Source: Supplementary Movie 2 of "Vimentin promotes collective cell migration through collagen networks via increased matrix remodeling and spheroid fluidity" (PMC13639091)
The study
The authors make spheroids of mouse embryonic fibroblasts, either wild-type or lacking the intermediate filament protein vimentin, embed them in three-dimensional collagen I gels, and ask what role vimentin plays in how groups of cells interact with and move through a fibrous matrix.

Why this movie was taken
It is part of the basic description of spheroid behaviour in collagen. This file shows a vimentin-null (Vim-/-) spheroid; a companion movie shows a wild-type one. Cells were grown in non-adhesive microwells for 2 days to form spheroids about 100-200 µm across, then embedded in 1.5 mg/ml rat tail collagen I. Single panel, widefield phase contrast, 10x objective, greyscale, no fluorescent marker; the grey surroundings are the collagen gel. The movie covers 3 to 42 h after seeding in 160 frames, so about 15 min per frame if evenly spaced (estimated from the frame count). No clock is printed. Scale bar 100 µm.

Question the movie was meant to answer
How do the shape, edge and projected area of a spheroid without vimentin behave over time in a collagen gel, and what do its cells do at the boundary with the gel?

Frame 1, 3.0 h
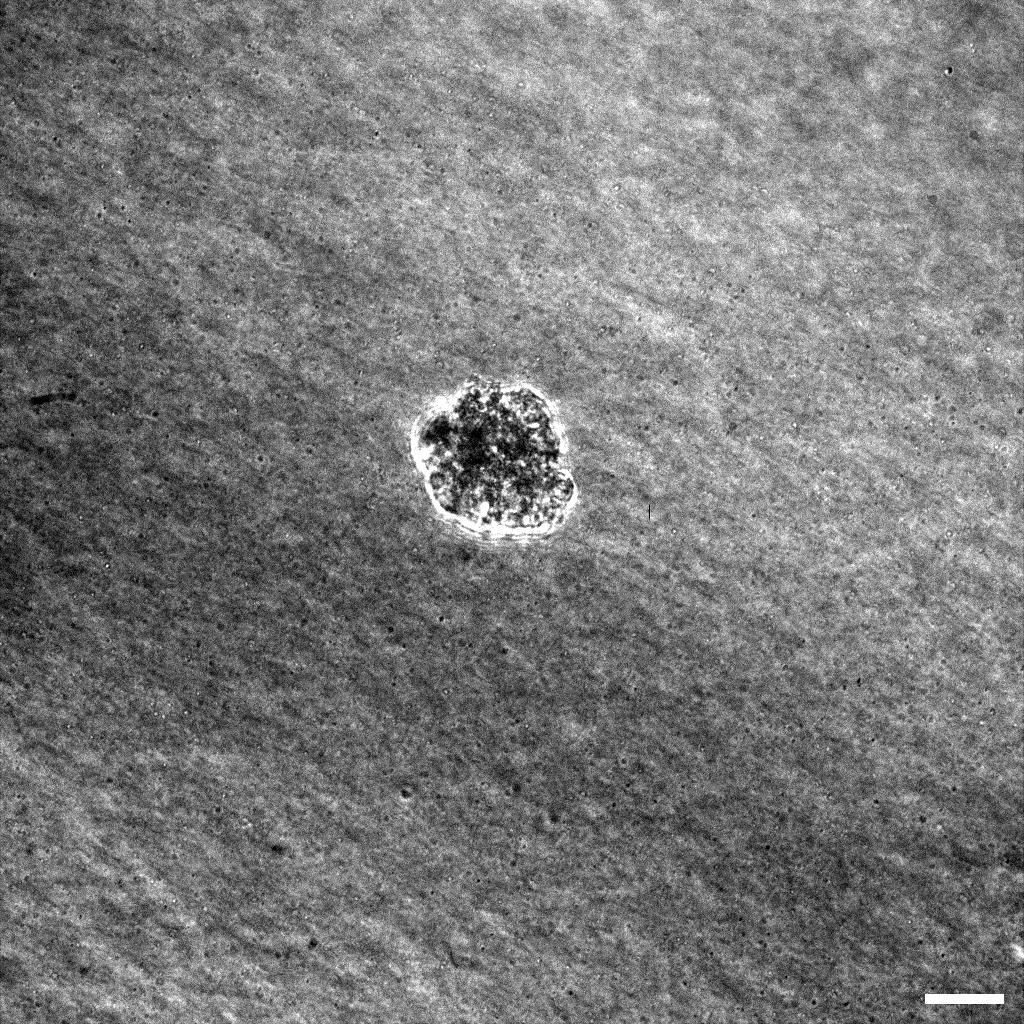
The spheroid is a compact ball of fibroblasts that pull on one another through cell-cell adhesions and cortical actomyosin, now surrounded by a porous network of collagen I fibrils. Fibroblasts normally grip such fibrils through integrins, extend actin-driven protrusions between them, and haul on them with myosin II; in other spheroid systems this pulls collagen inward, aligns it radially and gives cells tracks along which to leave. Vimentin normally forms a stretchable cage around the nucleus and through the cytoplasm, linking to actin and microtubules, and is known to affect contractility, adhesion turnover and resistance to large deformation. These cells lack it, so the movie probes whether they can still hold together, pull on the matrix and invade.

At 3 h the spheroid is cohesive and not yet invading. It spans roughly 200 µm, and its rim is sharp and continuous, with no protrusions or detached cells resolved in the gel. The outline is gently lobed, with a notch on one flank, so surface tension has probably not fully rounded the aggregate. Individual fibrils are not resolved, but the gel's faint oblique texture runs past the spheroid without converging on it, so there is no visible sign yet of traction remodelling the collagen.

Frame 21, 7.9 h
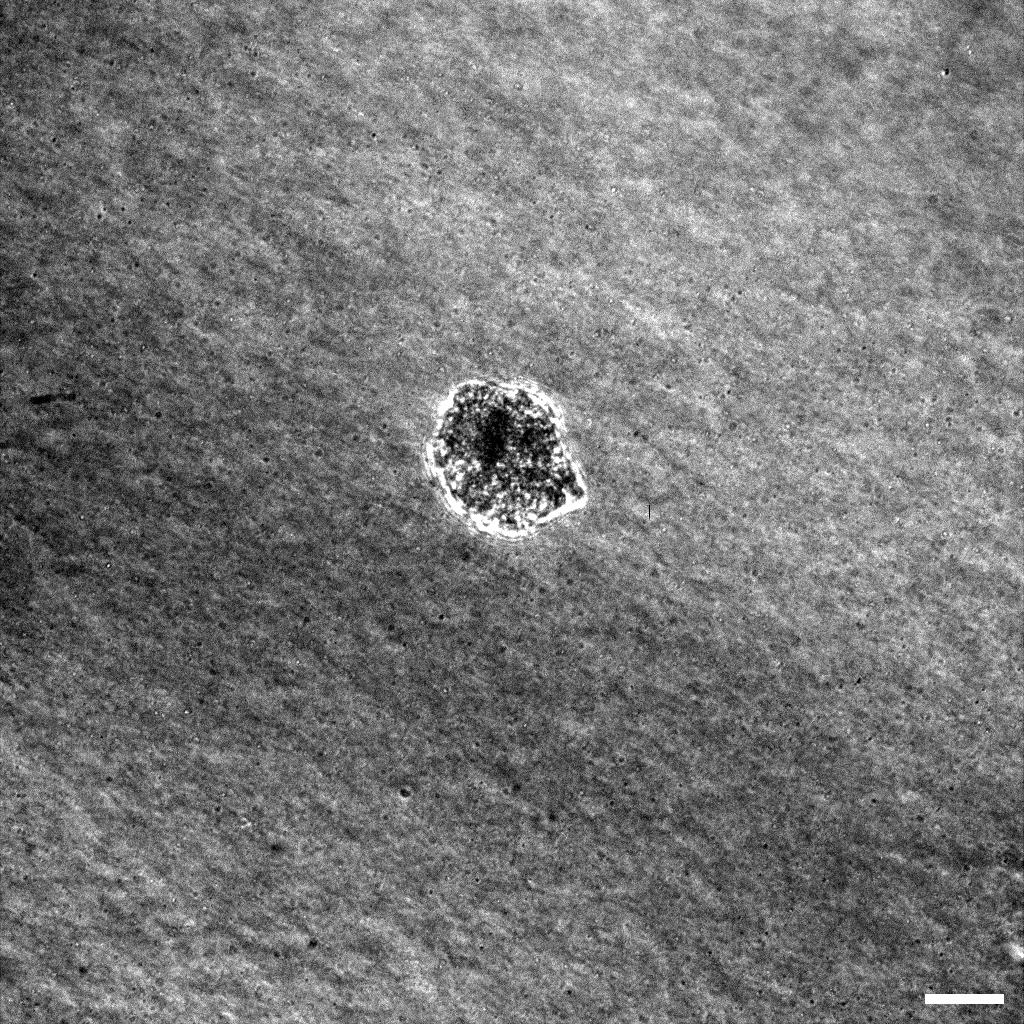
The spheroid is rounding up and compacting through internal rearrangement, while one group of rim cells stays pressed outward against the collagen. The cells beside the notch first bulged out as a small knob, deepening the notch until about 5.5 h. By 6.2 h the notch had largely filled, and the flank is now nearly continuous. Cell-cell adhesion and actomyosin tension probably drew neighbours together across the gap, so these cells can still cohere and reshape as a group without vimentin.

The knob did not fully merge. By 7.9 h it has sharpened into a pointed corner about 10-15 µm beyond the earlier edge, while the opposite flank has drawn in by roughly 20 µm, and projected area has fallen by roughly 7%. The collagen is already being hauled in: gel texture within 300 µm of the spheroid's centre has moved about 4 µm toward it, most on the retracting flank, and this fades to about 1 µm beyond 550 µm. Cells without vimentin therefore grip and pull the fibrils, although the texture shows no clear radial alignment. The point may be one such pulling cell, or just a lobe that tension has not yet absorbed. No cell has left.

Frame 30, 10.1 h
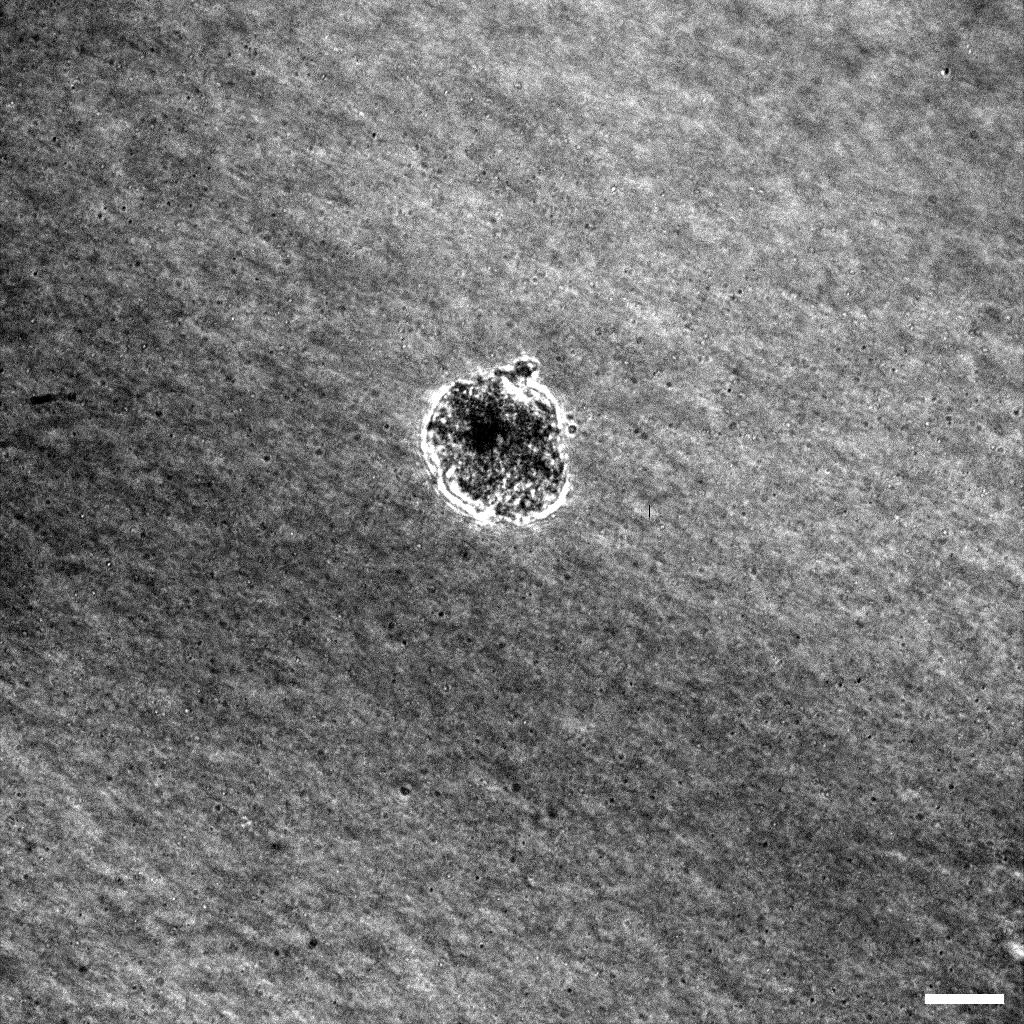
The spheroid is still rounding its main body, but individual cells or cell fragments are now loosening from its rim. The pointed corner stayed out until about 9.4 h, with the flank beside it briefly indenting at 8.6 h, then was drawn in by roughly 20 µm to leave a smooth edge by 10.1 h. This weakens the idea that it was an anchored invading cell; cortical tension and cell-cell adhesion probably reabsorbed a lobe.

Elsewhere on the rim, rounded cells bulged out by 8.4 h and persist as a knob about 25 µm beyond the edge. A separate round body roughly 10-15 µm across emerged at the indented flank around 8.9-9.4 h and remains beside it. Neither shows the spindle shape or long protrusions expected of fibroblasts gripping fibrils, so they may be poorly attached, blebbing or dying cells squeezed out, rather than migrants. The mass as a whole keeps pulling: the nearby collagen has now been drawn in by about 5 µm since 3 h, still without clear radial alignment. Traction on the gel and outward invasion are thus separate here, the first present and the second absent.

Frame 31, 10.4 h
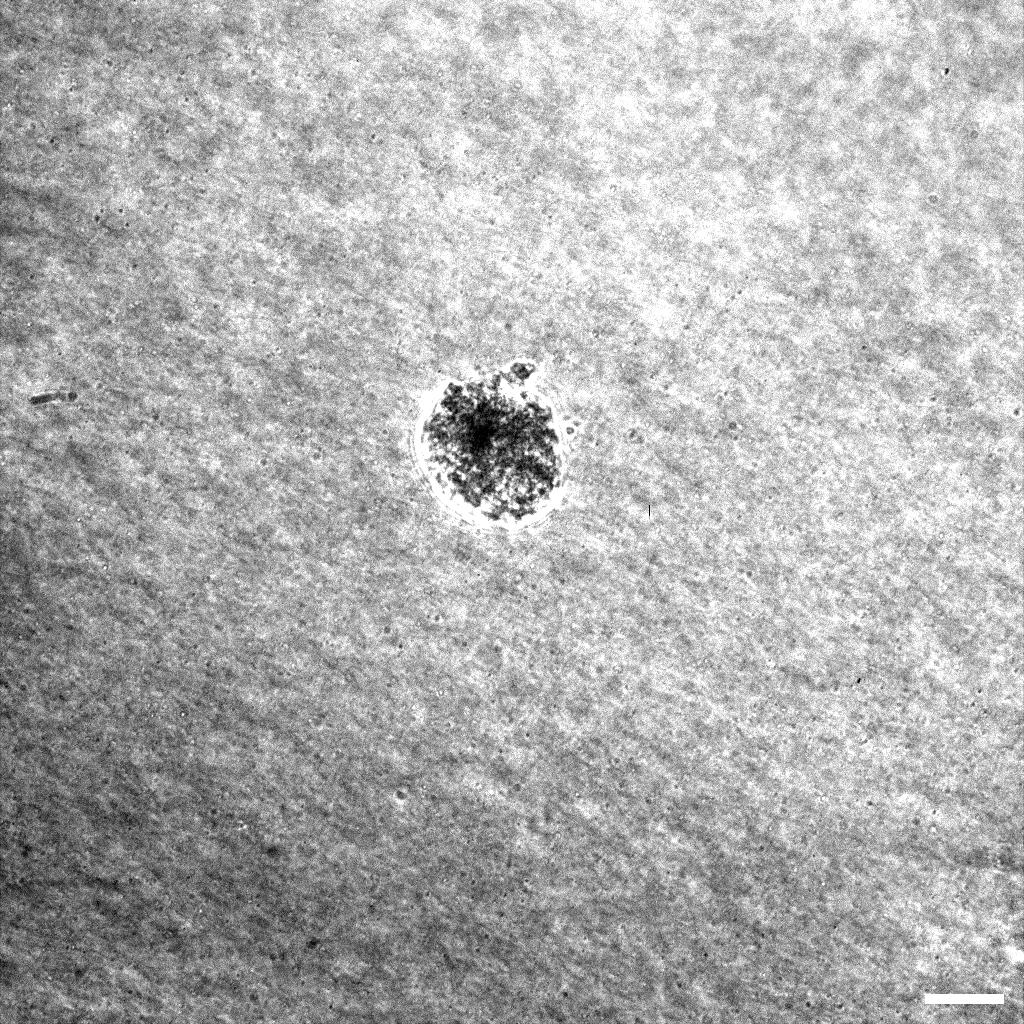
The spheroid has not measurably changed its organisation in this roughly 15 min step: the vimentin-null cells remain a cohesive, rounded mass, and none has set out into the collagen. The rounded knob still sits on the rim and the small round body still lies beside the flank, neither having lengthened into a spindle or sent out a resolvable protrusion. Their persistence makes a momentary bleb less likely, but leaves open whether they are weakly attached living cells or dying cells and fragments.

The cell mass looks slightly smaller and its edge less distinct, but the whole field brightened at once and the phase halo widened over the rim, so this should not be read as a sudden contraction. The collagen agrees: its inward displacement of about 5 µm near the spheroid is unchanged across the step. The cells therefore neither released nor suddenly increased their slow pull on the fibrils.

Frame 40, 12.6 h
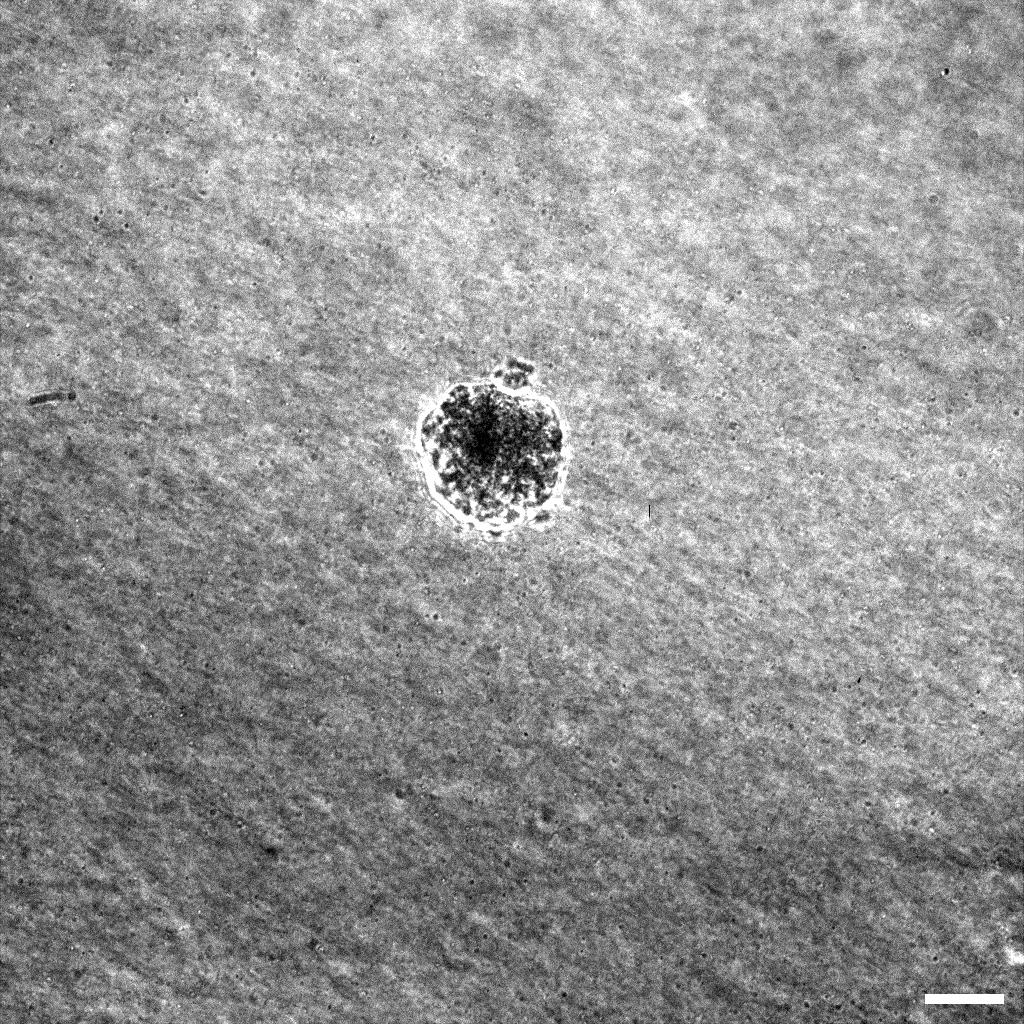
The vimentin-null spheroid keeps its cohesive, rounded core while more cells or fragments collect at its rim. The knob has grown from roughly 30 µm to 50 µm across and now looks like a cluster of several small rounded bodies, set off from the main mass by a narrow boundary. On the opposite side, small bodies begin to appear around 11.3-11.8 h, and by 12.6 h several line the edge. The body beside the flank is no longer distinct, so it may have been reabsorbed or left the focal plane.

These outer bodies probably adhere less strongly than the core and are sorted outward by its tension, or they are dying cells being shed; phase contrast cannot separate the two. None has elongated into the gel, so this is not yet clear invasion. The core's pull on the collagen keeps building: gel within 300 µm of its centre has moved about 6 µm inward since 3 h, and gel 300-450 µm away about 5 µm. This traction reaches far through the fibre network but remains small, and it has not drawn cells out along it.

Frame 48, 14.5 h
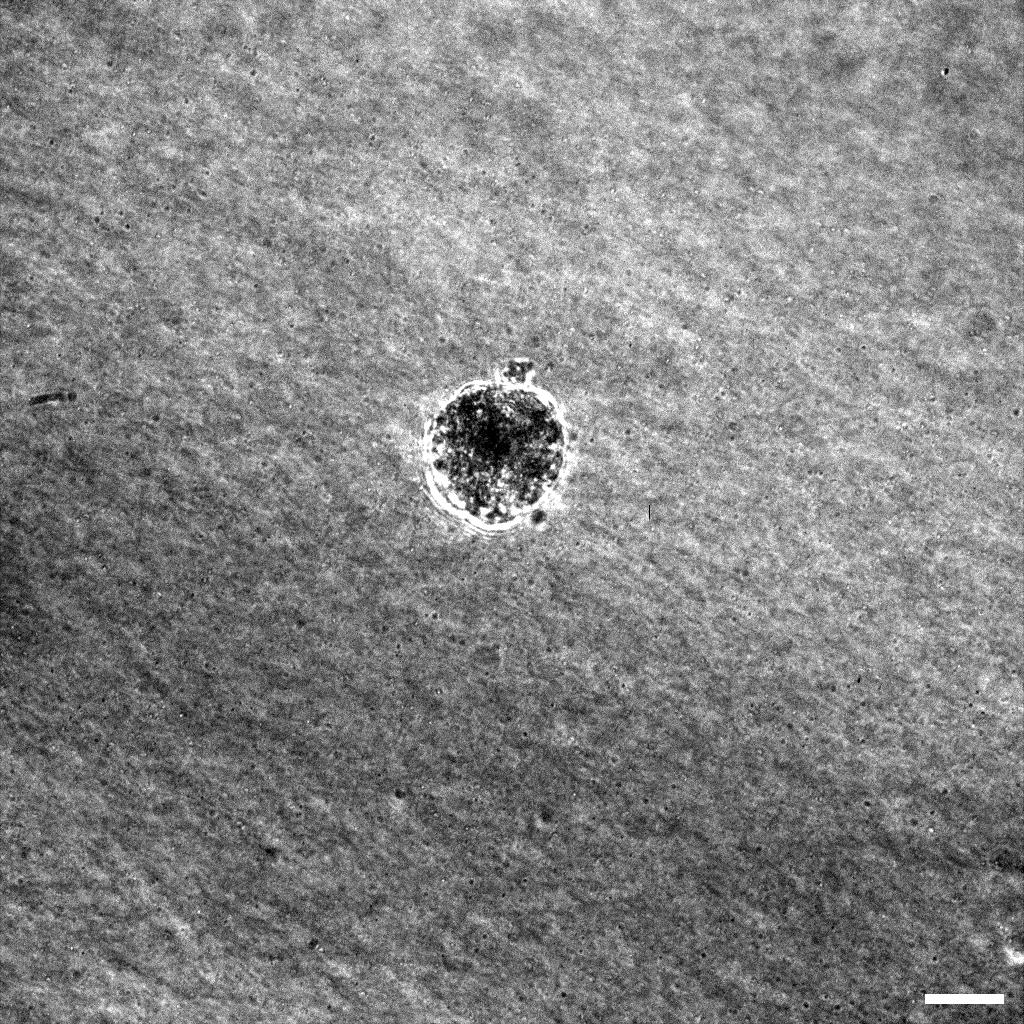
The vimentin-null spheroid is tightening into a smoother, rounder ball, and its cells are still not invading. The shallow indentation beneath the knob persists until about 13.5 h and is largely filled by 14.3 h. The flank farthest from the small outer bodies draws in by only about 5 µm, so this is mainly surface smoothing with little loss of area. Cortical actomyosin tension and cell-cell adhesion probably drive it, which means neither visibly fails without vimentin, although a slight focus shift could also sharpen the rim.

Most of the small bodies lining the edge at 12.6 h are no longer distinct, so they were probably drawn back in or left the focal plane. This weakens the earlier suggestion of progressive shedding. One dark, rounded body of about 20 µm remains at the rim, and the knob stays attached but slightly narrower, at about 40 µm. Neither elongates into the gel, and the collagen shows no clear radial alignment.

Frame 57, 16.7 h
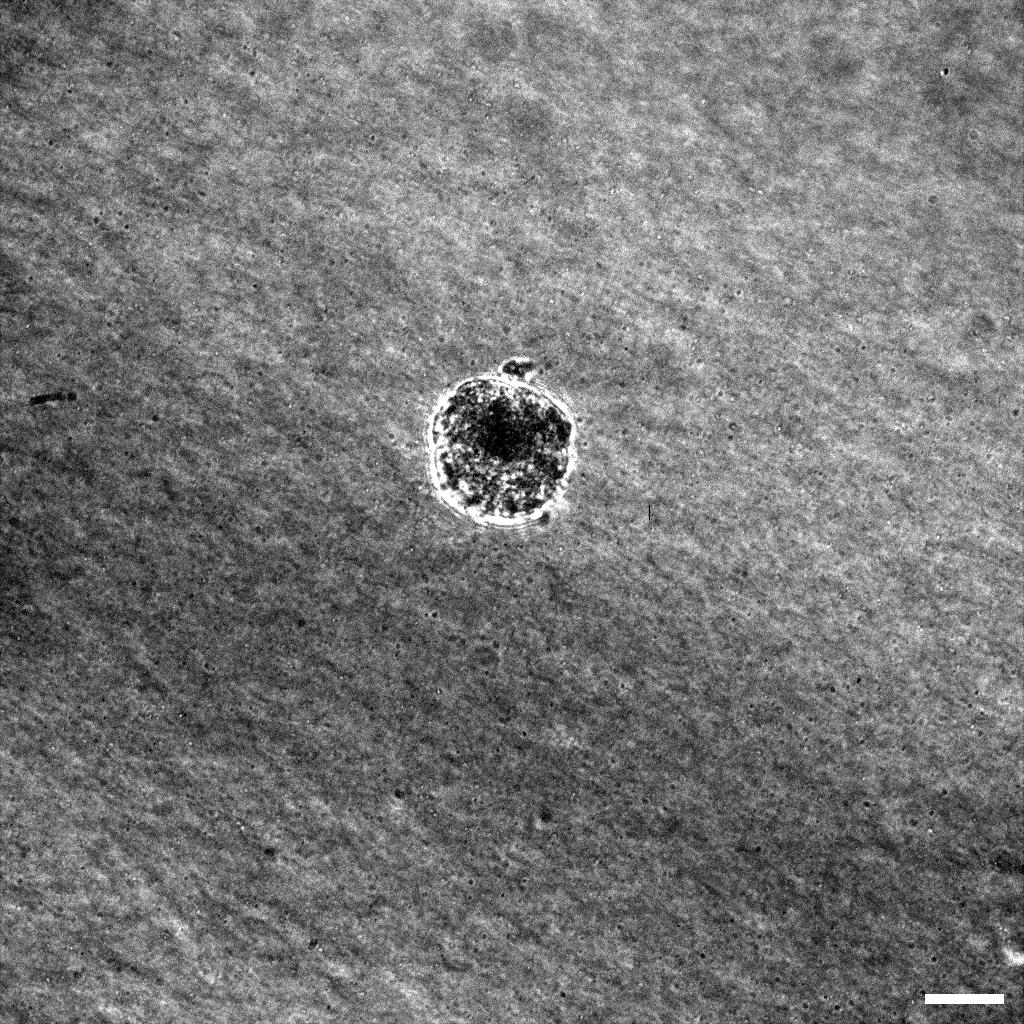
The vimentin-null cells are still reshaping as one cohesive mass rather than invading. A rounded cell or bleb about 25-30 µm across swells from the rim near the knob at 14.8 h, flattens by 15.3 h and is no longer distinct by 15.8 h. Recovery within about an hour suggests that a cell lost grip on its neighbours or its cortex gave way, then was drawn back by adhesion and actomyosin tension. A cell rolling through the focal plane would look similar.

Between 16.2 and 16.7 h, the flank below that site moves outward by about 10 µm while the opposite flank draws in by about 5 µm, so the spheroid is shifting or rotating slightly against the collagen with little change in area. The dark rounded body stays where it was as the rim comes to lie against it, so this is contact and not clearly reincorporation. The knob remains attached but has flattened into a cap, without elongating into the gel. The nearby collagen is now drawn in by nearly 8 µm since 3 h, about 1 µm more than at 14.5 h, so the cells continue to pull slowly on fibrils that still show no clear radial alignment.

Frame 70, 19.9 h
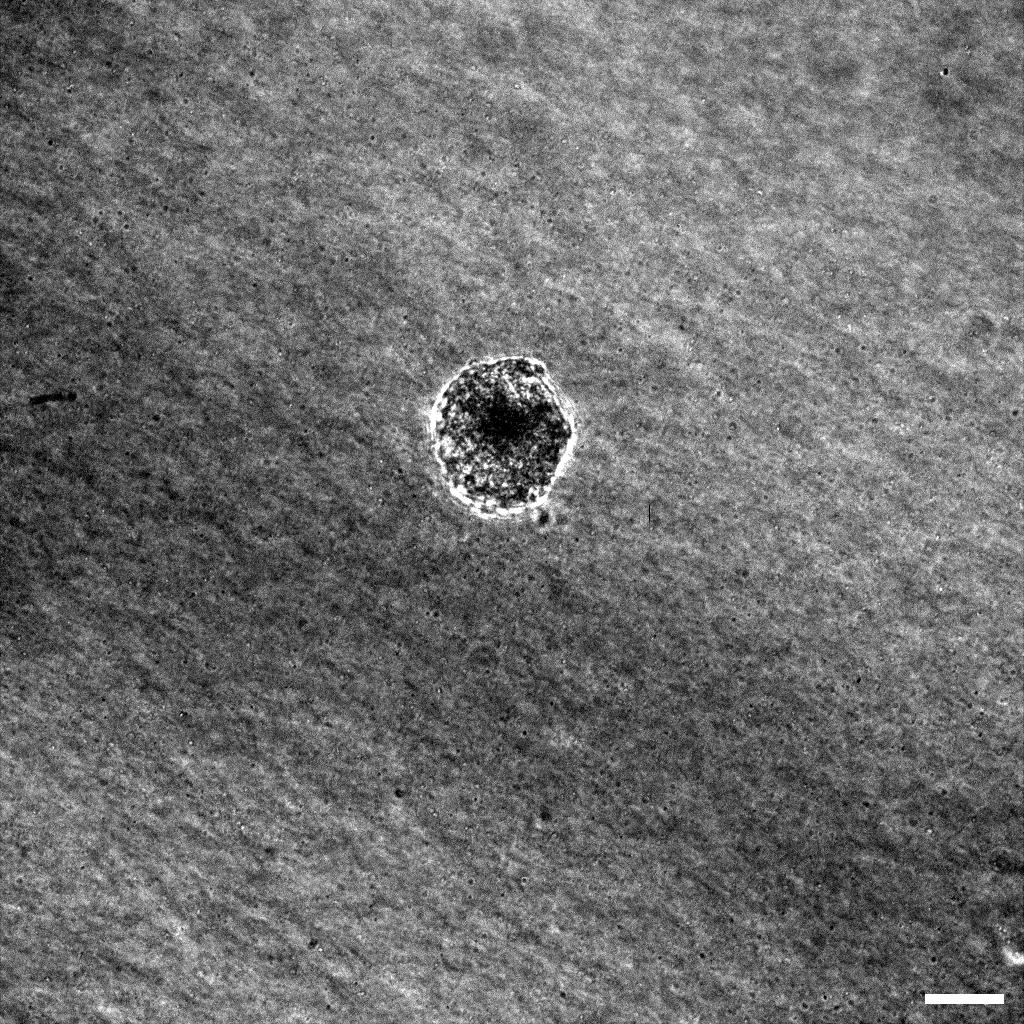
The vimentin-null cells have taken the knob back into the main mass, so the spheroid is still remodelling as a cohesive tissue rather than sending cells into the collagen. The knob stays distinct until 18.2 h, then its boundary with the core is largely lost by 18.9 h, leaving only a small rounded shoulder by 19.9 h. The knob's outer edge barely moves. Instead, the main mass fills in around it, advancing by roughly 20 µm, while the opposite rim draws in by about 10 µm. Cell-cell adhesion and actomyosin tension probably zipped the surfaces together, perhaps with the knob gripping collagen as an anchor; rotation of the spheroid could contribute.

The dark rounded body holds its place as the rim retreats and is again clearly separate, so it is probably lodged in the gel and weakly attached to the spheroid. It has not elongated. The collagen has crept in slightly further, to about 8 µm nearby since 3 h, but shows no clear radial alignment.

